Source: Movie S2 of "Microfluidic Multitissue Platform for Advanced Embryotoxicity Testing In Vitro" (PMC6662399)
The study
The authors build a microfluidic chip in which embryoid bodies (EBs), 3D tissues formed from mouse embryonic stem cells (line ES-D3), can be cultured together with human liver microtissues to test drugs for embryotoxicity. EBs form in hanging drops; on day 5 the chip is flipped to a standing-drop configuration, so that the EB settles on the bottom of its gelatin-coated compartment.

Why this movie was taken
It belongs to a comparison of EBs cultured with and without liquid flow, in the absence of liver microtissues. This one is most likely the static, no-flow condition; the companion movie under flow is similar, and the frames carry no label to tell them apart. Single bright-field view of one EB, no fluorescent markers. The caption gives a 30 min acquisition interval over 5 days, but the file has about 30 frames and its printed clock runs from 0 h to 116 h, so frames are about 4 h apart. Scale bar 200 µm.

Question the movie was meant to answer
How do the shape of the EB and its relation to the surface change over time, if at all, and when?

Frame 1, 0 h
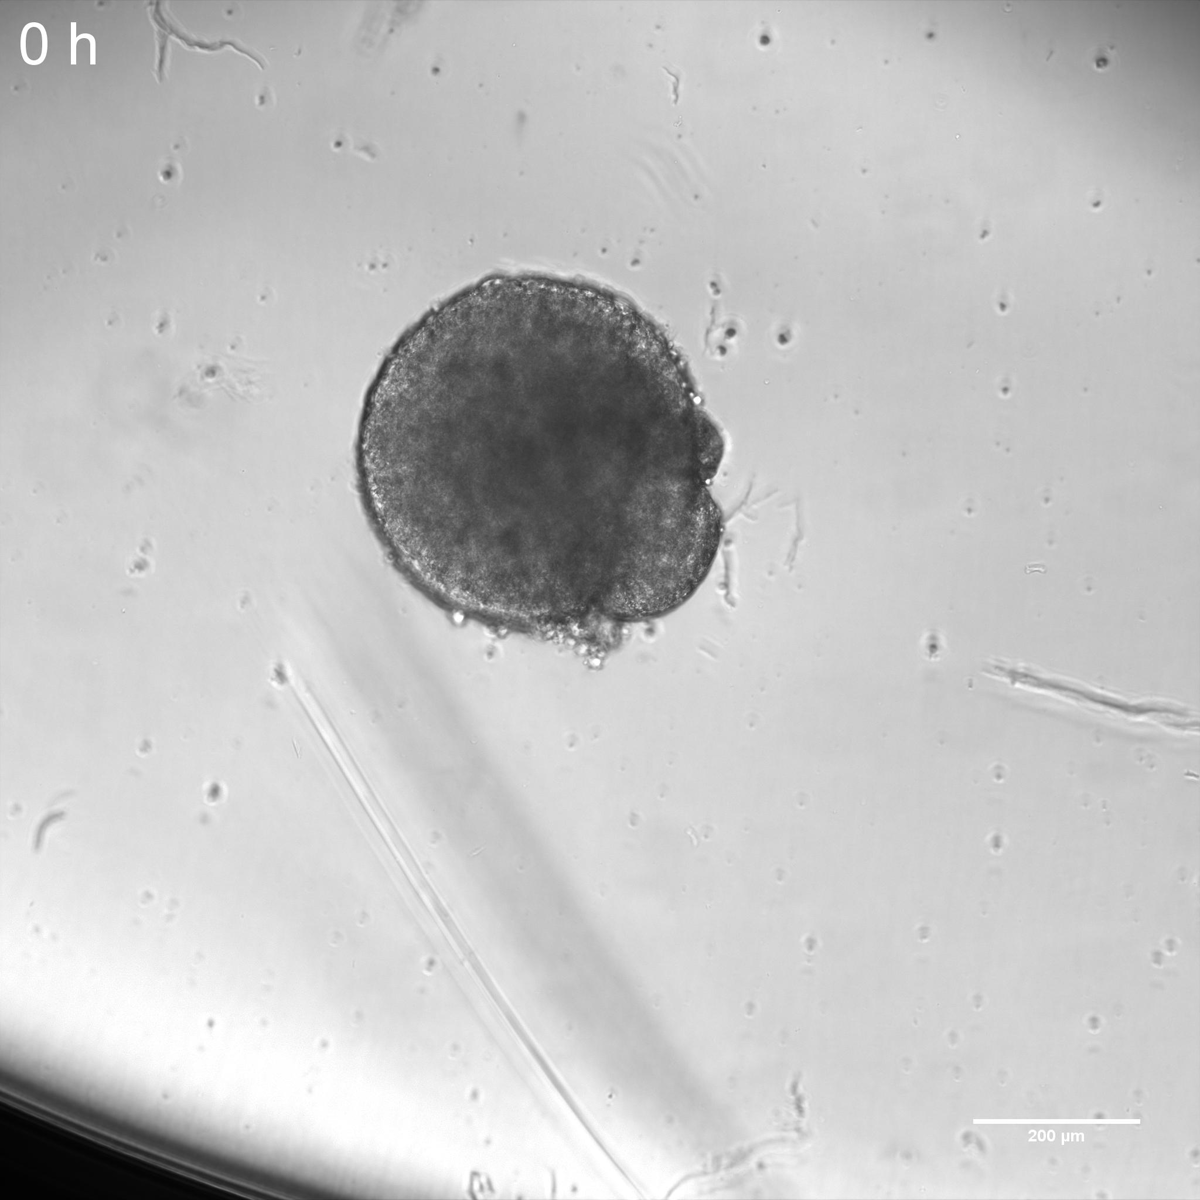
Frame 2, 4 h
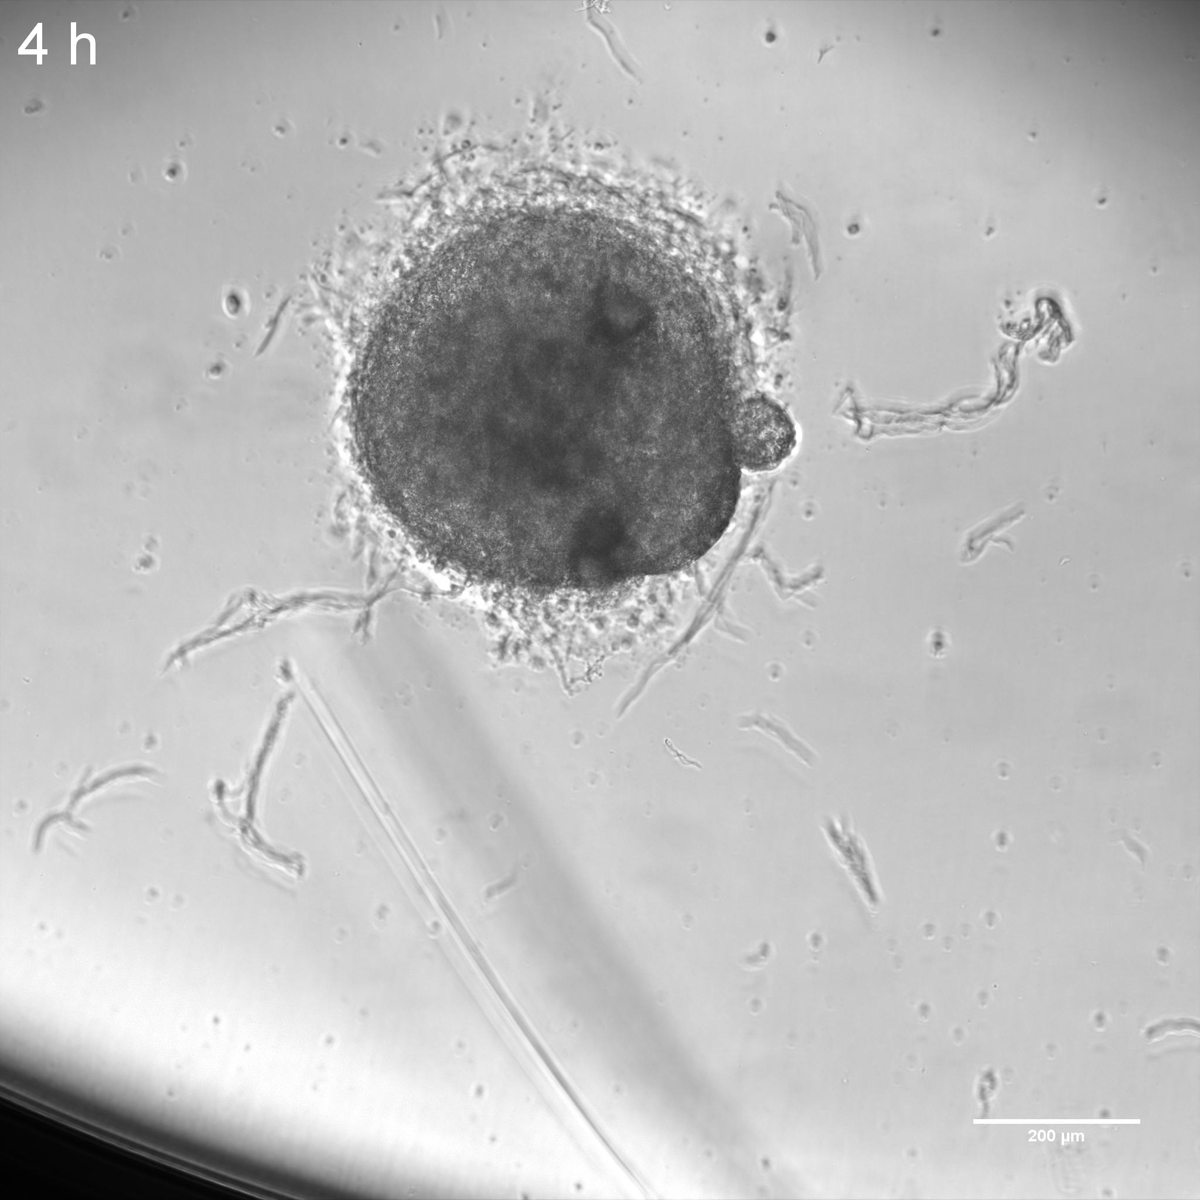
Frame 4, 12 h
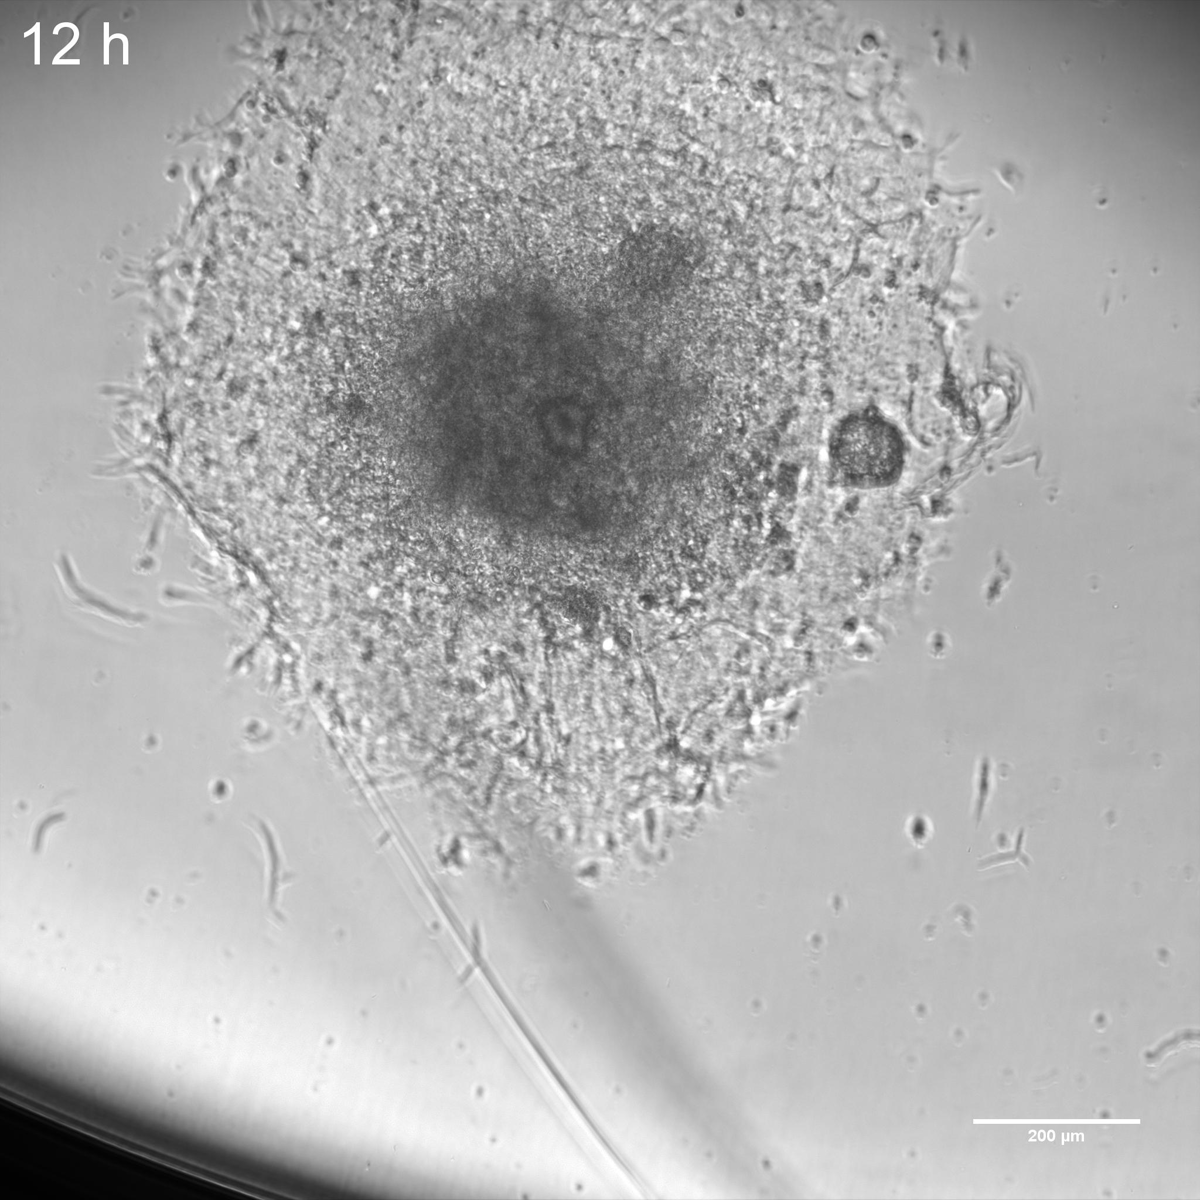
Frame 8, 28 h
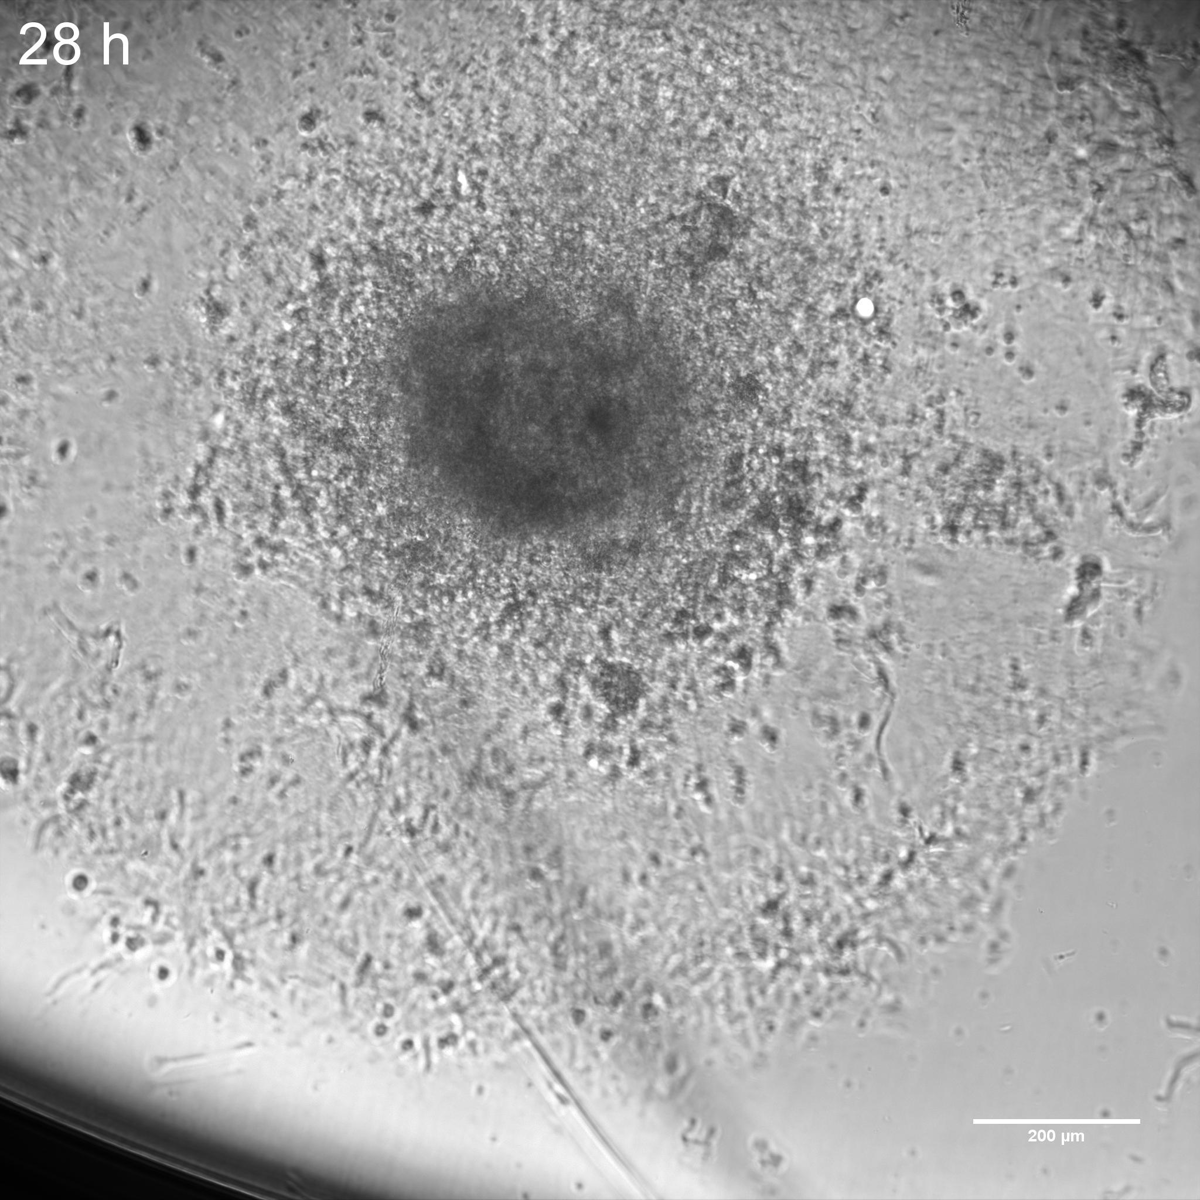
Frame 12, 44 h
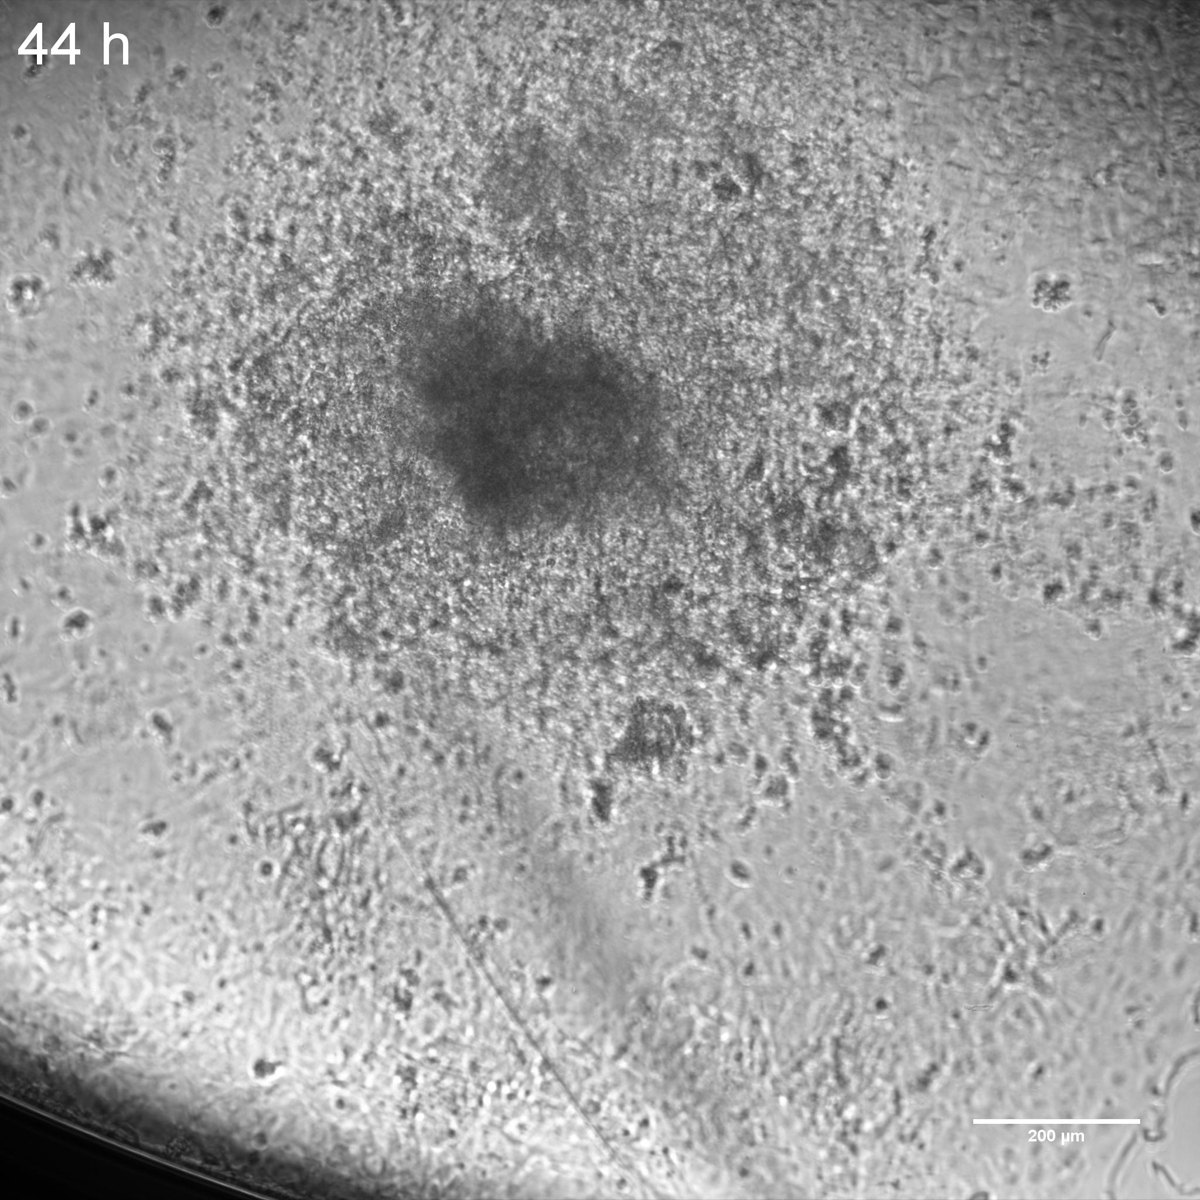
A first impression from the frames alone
Sphere-to-sheet switch is largely complete within two frame intervals, in contrast to the long delay in the companion recording. Seen: at 4 h the body is still a sharp-edged ball with a loose collar. By 8 h that edge is gone and a continuous sheet surrounds a diffuse core, and by 12 h the sheet leaves the view. According to my earlier summary, the companion body stays compact until about 40 h. Spreading aggregates are known to behave like wetting droplets, with the outcome set by cohesion versus adhesion. Inference: two bodies from the same protocol may sit on opposite sides of a wetting threshold. Flow, gelatin quality, conditioned medium retained without flow, or the maturity of the outer layer could set the threshold. If retained secreted factors or matrix promote adhesion, flow would delay attachment by washing them away. One body per condition cannot show this.

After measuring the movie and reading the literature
Flow delays embryoid body spreading; paper says so
In these recordings one ball of mouse embryonic stem cells in still liquid begins to flatten within 4 hours, while two balls in rocking flow stay compact for about 30 to 40 hours, a delay the authors already report and attribute to flow jostling the balls.

What cannot be tested comes first: these files hold one static and one flow spreading movie, so neither the cause of the delay nor its spread between bodies can be established from them.

An embryoid body is a ball of differentiating stem cells. On a sticky floor it should attach, send out a skirt of cells and flatten. The first reader noted that the still-liquid body does this quickly while the companion waits.

That description holds, for one static body against two flow bodies, one of which is seen only in a figure. In still liquid a collar is present at 4 h, the sharp edge is gone at 8 h, and the sheet passes the top of the view at 12 h. Its median margin radius goes from 249 µm to 341, 447 and 530 µm at 4 h steps. 'Largely complete' is too strong: the margin still advances at 20 h and a core remains. The flow body reaches a sustained 5% outline change only at about 29-33 h in all six settings, and shows an obvious sheet at 44-48 h. A stricter statistical criterion finds a small change as early as frames 21-22 in two of six settings, and the floor is out of focus until 40 h, so the exact onset is soft.

The contrast is not new. The paper reports a mean delay of about 40 h under flow, cites these two movies, and attributes it to small flow-driven movements. Figure S3 is this body; Figure S4 appears to be another flow body, with onset at 40-44 h. Figure 3 seems to show spreading within 8 h under flow, but its pictures look like Figure S4 at 40-48 h. Figures 5, S8 and S9 give no onset times.

A fixed wetting threshold is not favoured, since the flow body spreads fully in the end; a threshold reached late is not excluded. Retained secreted factors are untested. Spreading as a film around a core over hours is known (PMC5691206).

I could check part of the paper's explanation in one body. Early on it swivels by about 11 degrees per frame and moves back and forth, 213 µm of path for 18 µm net, as jostling predicts. This dies down by about 20 h, and from about 30 h the body moves steadily in one direction as its outline grows. Jostling fits the early part of the delay; whether a second, slower step follows is only a lead, weakened by the early-onset settings and by the lack of a static control. Several bodies filmed with focus on the floor, with the tilt stopped at different times, would test it.

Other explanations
(1) Body-to-body, coating or well differences as a main contributor: about 20%. For: 1 static and 2 flow bodies; a scratch lies beside the static body; the two movie bodies differ in dark diameter (414 and 375 µm). Against: the paper states a mean delay, but without n or spread in the passages read; on-chip diameters at day 5 are 411 ± 14 µm in monoculture (n = 12), so the flow body is small but size alone is an untested reason.
(2) Wetting threshold between cohesion and adhesion (first reader): about 10%. For: sheet around a core resembles published spreading aggregates. Against: the flow body also spreads fully, so the two are not on fixed opposite sides; a threshold crossed late as the body matures is not excluded. Cohesion and adhesion were not measured.
(3) Secreted factors or matrix retained without flow: about 10%. For: would fit a lag after motion dies down. Against: nothing direct; flow moves medium within a connected network, so dilution is likelier than removal (inference). Untested.
(4) Focus artefact for the whole delay: under 5%. It may shift onset by some hours, but the dark body's diameter is 375-383 µm to about 30 h.
(5) Late landing on the floor: under 5%; contact is not imaged.
Causes may combine, so the figures overlap.

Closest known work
PMC6662399 (source, opened): the same delay, the same comparison and a mechanical explanation. Left over here: margin radii and the motion record of one flow body.
PMC5691206 (opened), nearest paper other than the source: sarcoma-cell aggregates on fibronectin spread as an expanding monolayer around the aggregate, treated as wetting, imaged at 0-15 h. Same form and timescale as the static body; differs in cell type and coating, no flow comparison in the passages read.
PMC12442610 (opening only): active wetting of breast cancer spheroids through fluidity and integrins; different tissue.
PMC5018318 (opening only): EB-explant outgrowth in a closed automated system; no delay seen in the opening.

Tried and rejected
Texture-area sheet segmentation collapsed in several companion frames and was replaced by radial margins. Stage registration in the static movie fails from frame 5 on (peak below 0.1), so static motion is quoted only for 0-12 h; static rotation tracking is unusable before 16 h (correlation about 0.3), so the rotation lock has no static control. My earlier statement of an 11-16 h gap between rotation lock and outline growth was too firm: depending on the criterion, the gap is from about 0 to 17 h. Searches for a flow-caused delay in EB spreading returned no closer paper than the source in titles and openings.

